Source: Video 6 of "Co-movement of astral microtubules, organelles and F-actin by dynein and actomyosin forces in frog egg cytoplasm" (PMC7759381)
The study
The authors use cell-free, actin-intact interphase egg extract from Xenopus laevis, in thin chambers about 20 µm deep between two coverslips. Artificial microtubule organizing centers (beads carrying an antibody that activates Aurora kinase A) nucleate radial arrays of microtubules called asters. The authors film several cytoplasmic components together to ask how they behave relative to one another.

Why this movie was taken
It adds keratin to the set of components examined. It belongs to experiments in which the coverslips carry an antibody against HOOK2, an adapter that recruits the motor dynein from the extract, so the fixed surface can pull on microtubules; the caption itself does not restate this coating. Four panels show the same field: microtubules (cyan, tubulin-Alexa Fluor 647, top left), F-actin (green, Lifeact-GFP, top right), keratin (red, anti-keratin-Alexa Fluor 568, bottom left) and DIC (grey, bottom right). The printed clock runs from 0.0 to 5.5 min. Scale bar 100 µm.

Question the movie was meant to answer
How does the keratin network behave over time, compared with the microtubule asters and F-actin?

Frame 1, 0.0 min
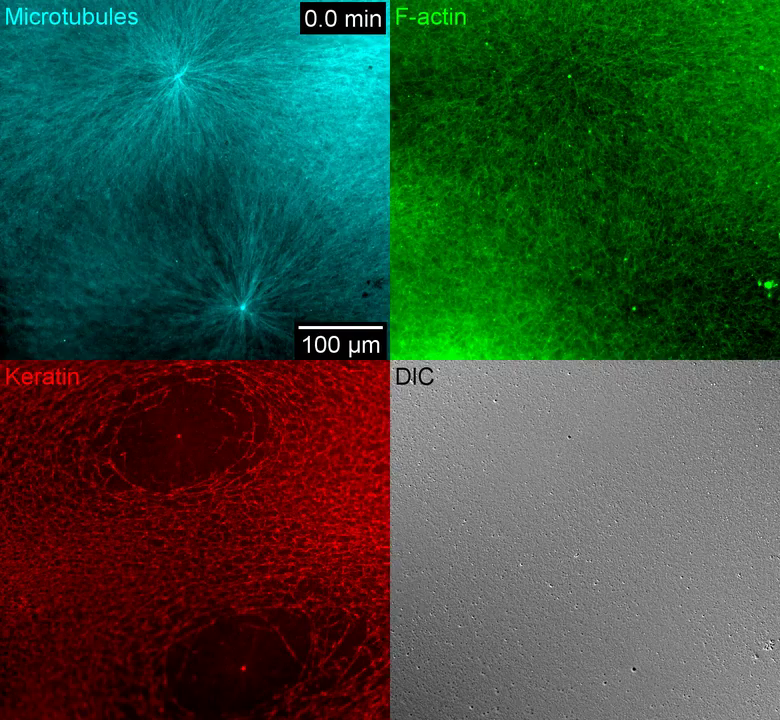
This is undiluted frog egg cytoplasm without a cell boundary: a film of extract in which microtubules, actin, keratin and organelles share one crowded space. Each Aurora A bead acts as an artificial centrosome, nucleating microtubules whose plus ends grow outward. Dynein walks toward minus ends, so dynein held on the glass by HOOK2 should drag microtubules outward, plus end first, and a lopsided aster should be pulled toward its longer or denser side. The test is whether keratin, an apolar, long-lived intermediate filament network, travels with the asters, resists them or is pushed aside.

Two large asters are already established, their centers about 290 µm apart and their arrays filling much of the space between. Both are lopsided: microtubules are densest in a broad sheet on one flank of the upper aster and sparse around the lower center. Keratin is already organized around them: each center sits in a keratin-poor zone, the upper one roughly 180 by 130 µm, edged by cables that curve around it rather than pointing at it. Between the asters keratin remains a dense meshwork. The keratin-channel spot at each center is probably antibody caught on the bead. F-actin forms a fine mesh that continues through both centers, somewhat dimmer there but with no matching hole. One frame cannot say whether keratin was pulled outward, excluded or disassembled there.

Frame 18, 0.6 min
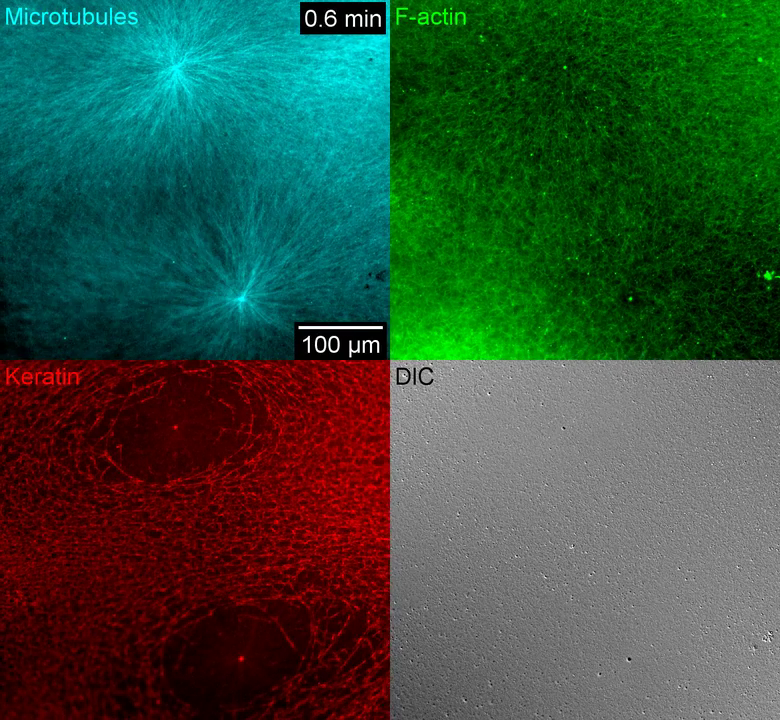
Microtubules, keratin and F-actin move together. Both aster centers shift about 11 µm the same way, roughly along the line from the lower aster toward the upper, in just over half a minute, and their spacing stays near 290 µm. Each keratin-poor zone keeps its size and its bead, and the cables around it shift by about as much as the center. Keratin is therefore neither being plowed through nor left behind, and F-actin and the DIC particles make similar shifts. Cytoplasm at one side of the field moves about 2 µm less along this line than cytoplasm at the other, in keratin and F-actin alike. A moving stage would shift everything equally, so the gel itself is probably moving and slightly deforming, through dynein on the glass or through flow in the chamber. No particle stays behind as an obvious mark on the glass.

The asters are also being remodeled. Tubulin signal around the lower center rises by about half, while the dense sheet beside the upper aster begins to fade, so microtubule mass appears to be shifting toward the lower center. Keratin stays sharp meanwhile, which argues against a simple loss of focus.

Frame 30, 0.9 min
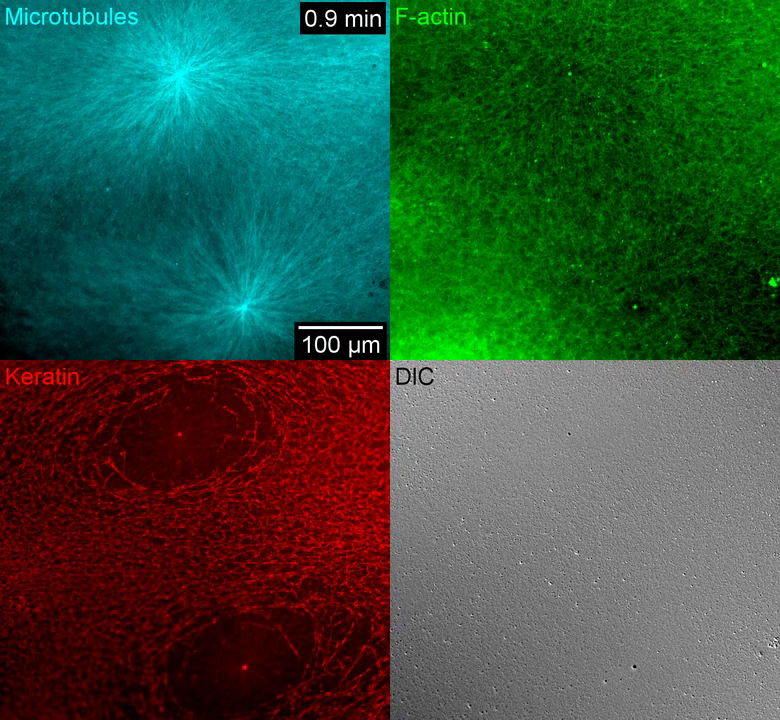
The coupled cytoplasm has reversed direction. Both aster centers now move about 10 µm from the upper aster toward the lower in roughly a third of a minute, nearly cancelling the earlier shift, and swing slightly sideways, so the path is a curve and not a simple retreat. Their spacing is near 291 µm. Keratin goes with them: each keratin-poor zone keeps its size and bead, and its encircling cables shift with the center, as do the F-actin mesh and the DIC particles.

A reversal does not argue against dynein. Motors on both sides of a large aster compete, and when one side wins and then yields, an aster can swing back and forth, as spindles and centrosomes do in other systems. An elastic recoil or a flow in the chamber could also reverse. Because the two asters swing together, whatever drives one is either shared or transmitted through the gel between them.

Microtubules keep redistributing: tubulin signal climbs further around the lower center and keeps falling in the dense sheet beside the upper aster, where individual fibers also become harder to see. Keratin and F-actin remain as sharp as before, so focus alone is an unlikely explanation.

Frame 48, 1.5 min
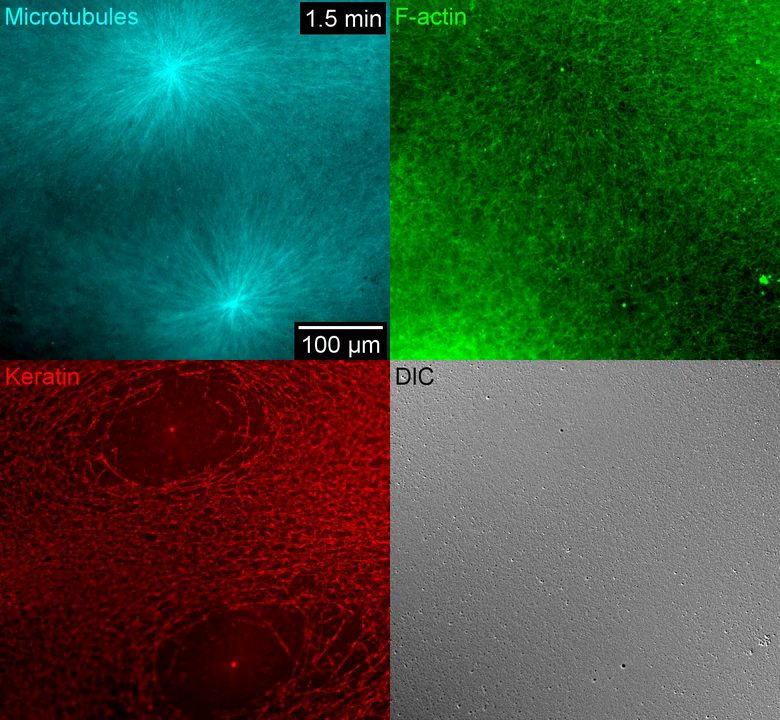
The asters and the cytoplasm around them follow a looping path. They finish the swing toward the lower aster by about 1.1 min, then turn back toward the upper while moving sideways, ending about 11–14 µm from where they stood at 0.9 min. The motion has now reversed twice, at intervals of about half a minute, which begins to look like an oscillation. Keratin still travels with the asters: each keratin-poor zone keeps its bead, the cables curving around it shift with the center, and F-actin and DIC particles trace the same loop.

The loop is not uniform. The lower center goes farther sideways and the upper slightly more outward, and keratin and F-actin show the same gradient across the field, about 3–4 µm more sideways motion near the lower aster. The gel is therefore being sheared as well as carried. The center spacing rises only to about 293 µm. Keratin between the asters remains a continuous meshwork, without visible tearing.

Tubulin around the lower center has roughly doubled since the start and the sheet beside the upper aster has lost over a third of its signal. Each aster now looks like a compact bright dome, with fewer distinct fibers between them.

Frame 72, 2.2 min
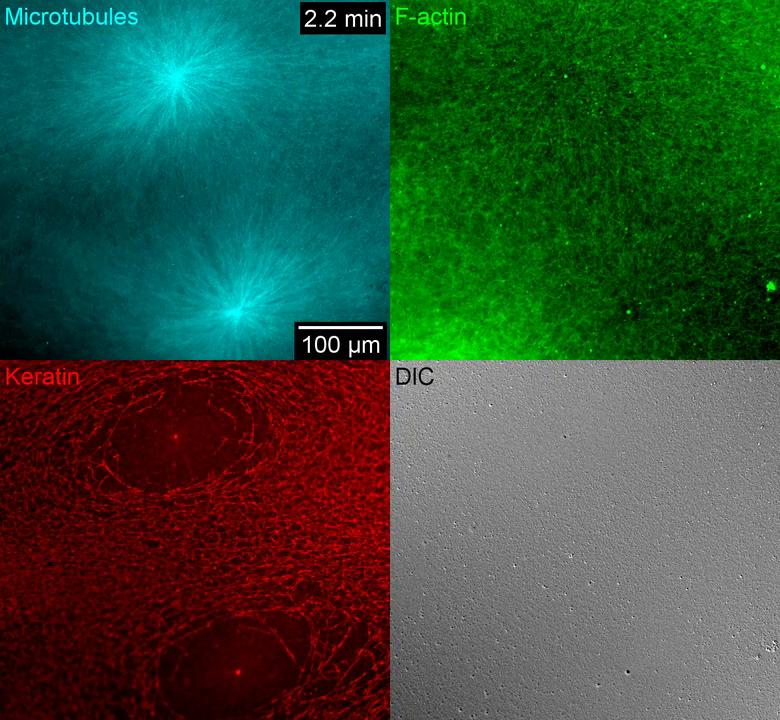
The asters and cytoplasm complete a second swing. They creep a few micrometers further outward past the upper aster, turn at about 1.7 min, and then move about 10 µm back toward the lower aster. Turning points have come at about 0.6, 1.1 and 1.7 min, so the motion is a regular oscillation with a period of a little over a minute, and the path is a loop because the sideways motion is out of step. A regular beat of this kind fits an active drive, such as opposing teams of dynein on the glass, better than a wandering stage; the smaller swing at one side of the field also rules against rigid motion of the whole view.

The center spacing breathes with the swing, dipping to about 290 µm and ending near 294 µm, so little lasting separation has yet built up.

Keratin oscillates with its asters: the curved cables shift with each bead, F-actin and DIC particles make the same swing, and the meshwork between asters neither tears nor visibly remodels. The gel is also slowly spreading. Keratin and F-actin have both stretched by about 3% across the field since the start, and the upper keratin-poor zone is several micrometers wider as part of that stretch.

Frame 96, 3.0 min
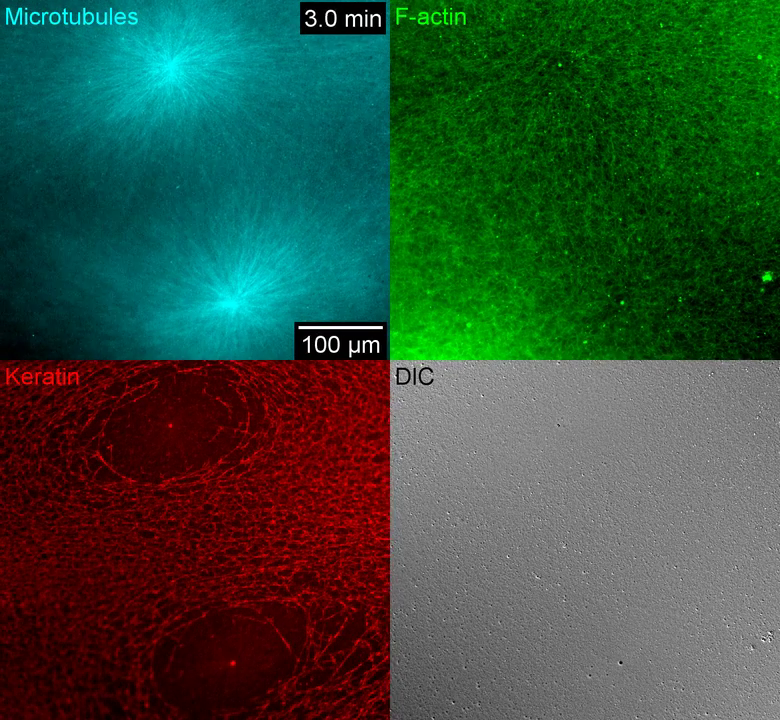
The oscillation continues with a larger stroke. After turning at about 2.3 min, both centers move back from the lower aster toward the upper by about 13–14 µm, with a sideways swing that partly reverses near the end. The previous swings were nearer 11 µm at the upper aster. A passive recoil should die away, so a stroke that grows suggests that something keeps feeding energy in, most plausibly dynein pulling from the glass, although nothing in this movie blocks dynein to test it.

Slow separation accompanies the swing. The center spacing reaches about 296 µm in the keratin and F-actin panels alike, 2 µm more than at 2.2 min and about 6 µm more than at the start. Keratin follows whichever way the asters go: its encircling cables stay with their centers, and the meshwork between them shows no tear. F-actin and DIC particles make the same swing with nearly the same amplitude and timing, so no network is seen to lag.

Microtubule redistribution is slowing. Tubulin around the lower center still creeps up, while the former dense sheet beside the upper aster is now little brighter than the space between the asters.

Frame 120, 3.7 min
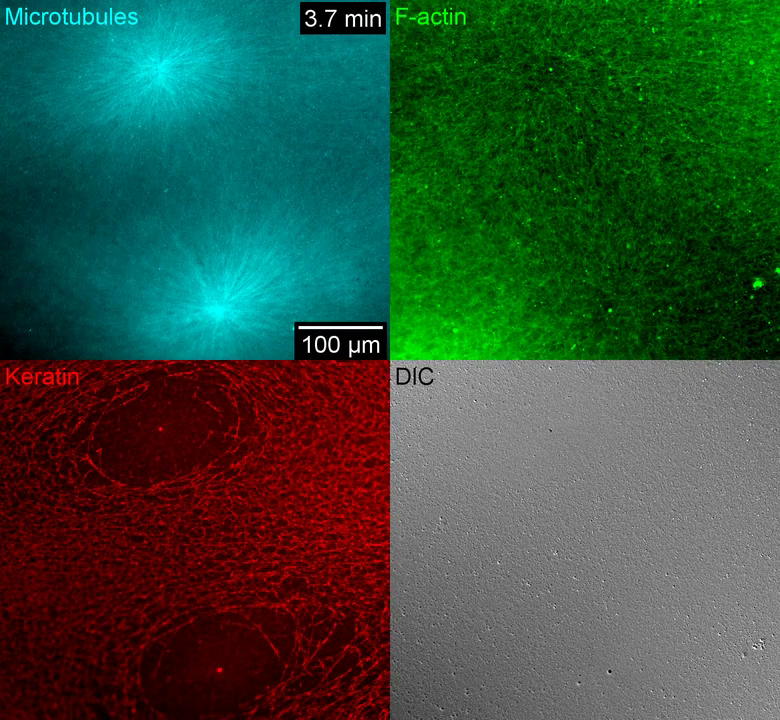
The asters swing again, and a slow separation persists through the reversals. Both centers move about 12 µm and 15 µm toward the lower-aster side by about 3.4 min, then partly return by 3.7 min while moving sideways by more than 10 µm. F-actin, DIC particles and debris suspended in the cytoplasm make the same excursion. The beat still takes a little over a minute, so this is a further cycle of the same oscillation.

The spacing rises by about 3 µm to roughly 299 µm in the keratin and F-actin panels alike, about 9 µm above the start. The separation belongs to a wider spreading of the gel: keratin, F-actin and DIC particles have all stretched by about 4–5% across the field and 2% along the line between the asters. Dynein pulling outward on the asters could drive this, as could uneven flow, and oscillation on top of it does not decide between them.

Keratin keeps pace. Its curved cables follow each bead, and the keratin-poor zones widen slightly along with the gel and not against it. The meshwork between the asters shows no tear.

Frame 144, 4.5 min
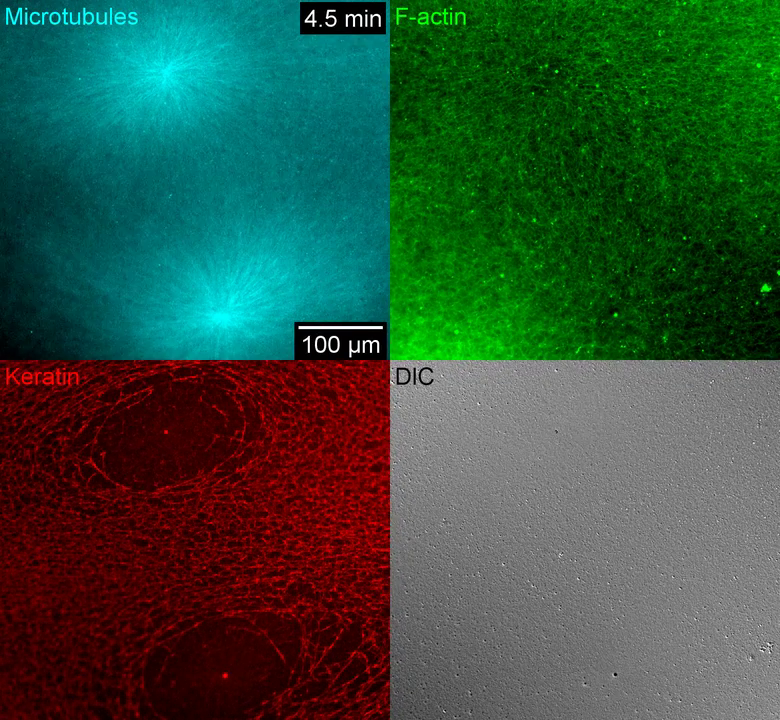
The asters go through another, still larger swing while continuing to move apart. Both centers shift about 10 µm from the lower aster toward the upper until about 4.1 min, completing a stroke of 16–19 µm begun at 3.4 min, and then move about 15 µm back toward the lower. The stroke has grown by roughly half since the first minute, which favors an active drive over a dying recoil. F-actin, DIC particles and suspended debris make nearly the same excursion.

The spacing reaches about 302 µm. It has now grown through swings in both directions, so it is a lasting deformation of the cytoplasm and not a phase of the oscillation. Outward pulling by dynein on the glass is plausible, without being tested here.

Keratin still travels with the asters: each keratin-poor zone keeps its bead, its cables move with it, and the meshwork between remains continuous. F-actin changes in one respect: bright puncta, scarcely more numerous than at the start until about 3 min, have become markedly more common, while the mesh around them stays equally sharp. They could be new actin foci or actin gathering on vesicles.

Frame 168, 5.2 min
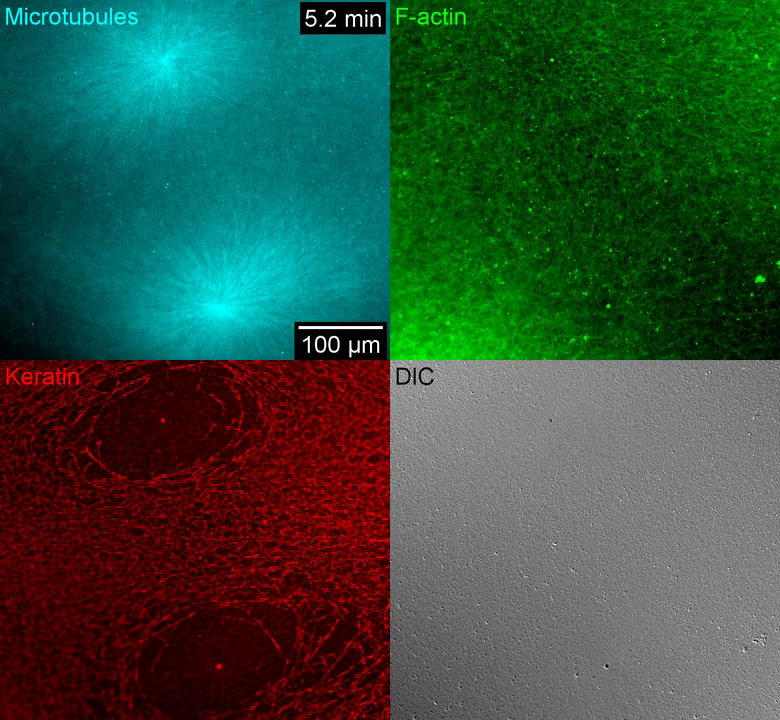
The asters keep creeping apart while the cytoplasm goes on oscillating. Both centers move sideways by about 12–15 µm until roughly 4.8 min, then swing from the lower aster toward the upper by about 14–16 µm while part of the sideways motion reverses. The beat and the looping path are the same as before, and the whole cytoplasm shares them.

The spacing reaches about 304 µm in the keratin and F-actin panels alike. That is about 10 µm gained since 2.2 min, built up steadily through swings in both directions. Slow outward pulling by dynein on the glass is a plausible cause, though this movie has no uncoated control and regional flow could also spread the film.

Keratin takes part in the separation. Its cables follow each bead, and each keratin-poor zone is now more than 10 µm wider than at the start, by about as much as the F-actin at its rim has moved outward. Keratin is therefore spreading with the gel and not visibly sliding through it. DIC particles spread as well, and the keratin between the asters shows no tear.

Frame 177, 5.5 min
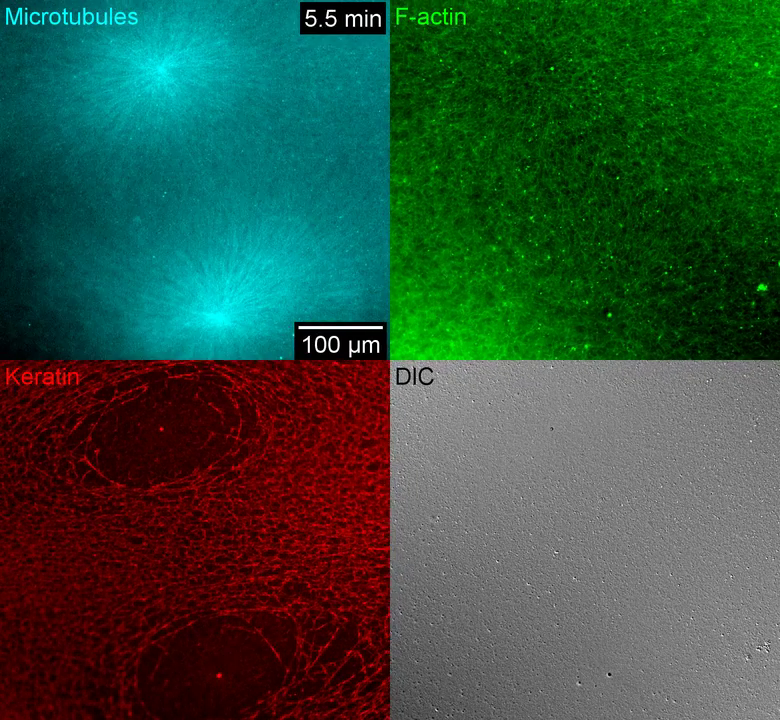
The asters finish the movie in mid-swing. Both centers move about 11 µm from the upper aster toward the lower within about 0.3 min, one stroke of the oscillation, and their spacing reaches about 305 µm. F-actin, DIC particles and suspended debris make nearly the same move. The cytoplasm has now swung through nearly five cycles without dying away, as expected if a motor on the glass keeps driving it.

Keratin again moves with its asters: the encircling cables shift with each bead, and the meshwork between stays continuous. Over the whole movie, keratin behaves like F-actin, following the asters through every reversal and through the slow 15 µm separation without being plowed through or left behind. Because the movement varies across the field in the same way in both networks, this is evidence that they deform together and not merely that the view drifted. It fits a mechanically integrated gel, although it does not show which network carries the force. The keratin-poor zones predate the movie, so their origin remains open.

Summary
In this egg cytoplasm, microtubule asters share a film with F-actin, keratin and organelles. Dynein held on the glass should drag the microtubules and load whatever is linked to them. Two asters and their keratin-poor zones already exist at 0.0 min. The whole cytoplasm then oscillates: it loops with a period of about 1.15 min, and the stroke grows from about 11 to 16–19 µm. The swing is about a third smaller on one side of the field, so it is motion of the gel and not of the stage. A sister movie on the same dynein-recruiting glass oscillates with about the same period in most regions, and there the size and timing differ strongly from place to place. Asters filmed separating, with no such coating stated, show no comparable swing.

Beneath the oscillation the gel spreads slowly. The center spacing grows from about 290 to 305 µm, and keratin, F-actin and DIC particles all stretch by about 6% across the field and 3% along the aster axis. Keratin follows without tearing. Dynein is the likely driver of the oscillation; for the slow spreading it is plausible, but regional flow remains possible.

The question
Largely answered. Keratin moves with the asters and F-actin through every swing (0.6, 1.1, 1.7, 2.9, 4.1 min), with the same amplitude and spatial gradient, and through the slow separation (3.0, 4.5, 5.5 min). Its cables stay around their centers, and the asters do not plow through it. This supports keratin as part of a mechanically integrated cytoplasm.

The limits are that neighboring regions move almost alike, so small slips of a few micrometers could be missed, and that no dynein-inhibited or keratin-disrupted control appears. The movie shows co-movement, without showing that keratin bears force.

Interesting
1. Keratin is depleted around each center and its cables curve around the hole, while F-actin continues through. Outward transport or pushing, or local disassembly near Aurora A, could cause this. The pattern is clear; the cause is not. Film aster growth from the start, with kinesin-1, dynein or Aurora A inhibited.

2. Microtubules are remodeled while keratin is not. In the first 1.5 min tubulin signal near the lower center doubles, and a dense sheet beside the upper aster loses over a third of its signal; by the end each aster is a compact dome with few distinct fibers between. Keratin and F-actin stay sharp, so focus alone is unlikely. Net growth near the centers, loss of peripheral microtubules, light damage or an imaging change in this channel could contribute. Confidence in the change is high, in the cause low; track plus ends with EB1 at lower light dose.

3. The keratin-poor zones widen by more than 10 µm, but F-actin at their rims moves outward by a similar amount, so they appear to dilate with the gel.

4. Bright F-actin puncta roughly double, mostly between 3.0 and 4.5 min. They could be new actin foci or vesicle-associated assemblies. Confidence in the increase is moderate. Take z-stacks with a membrane dye and test Arp2/3 inhibition.

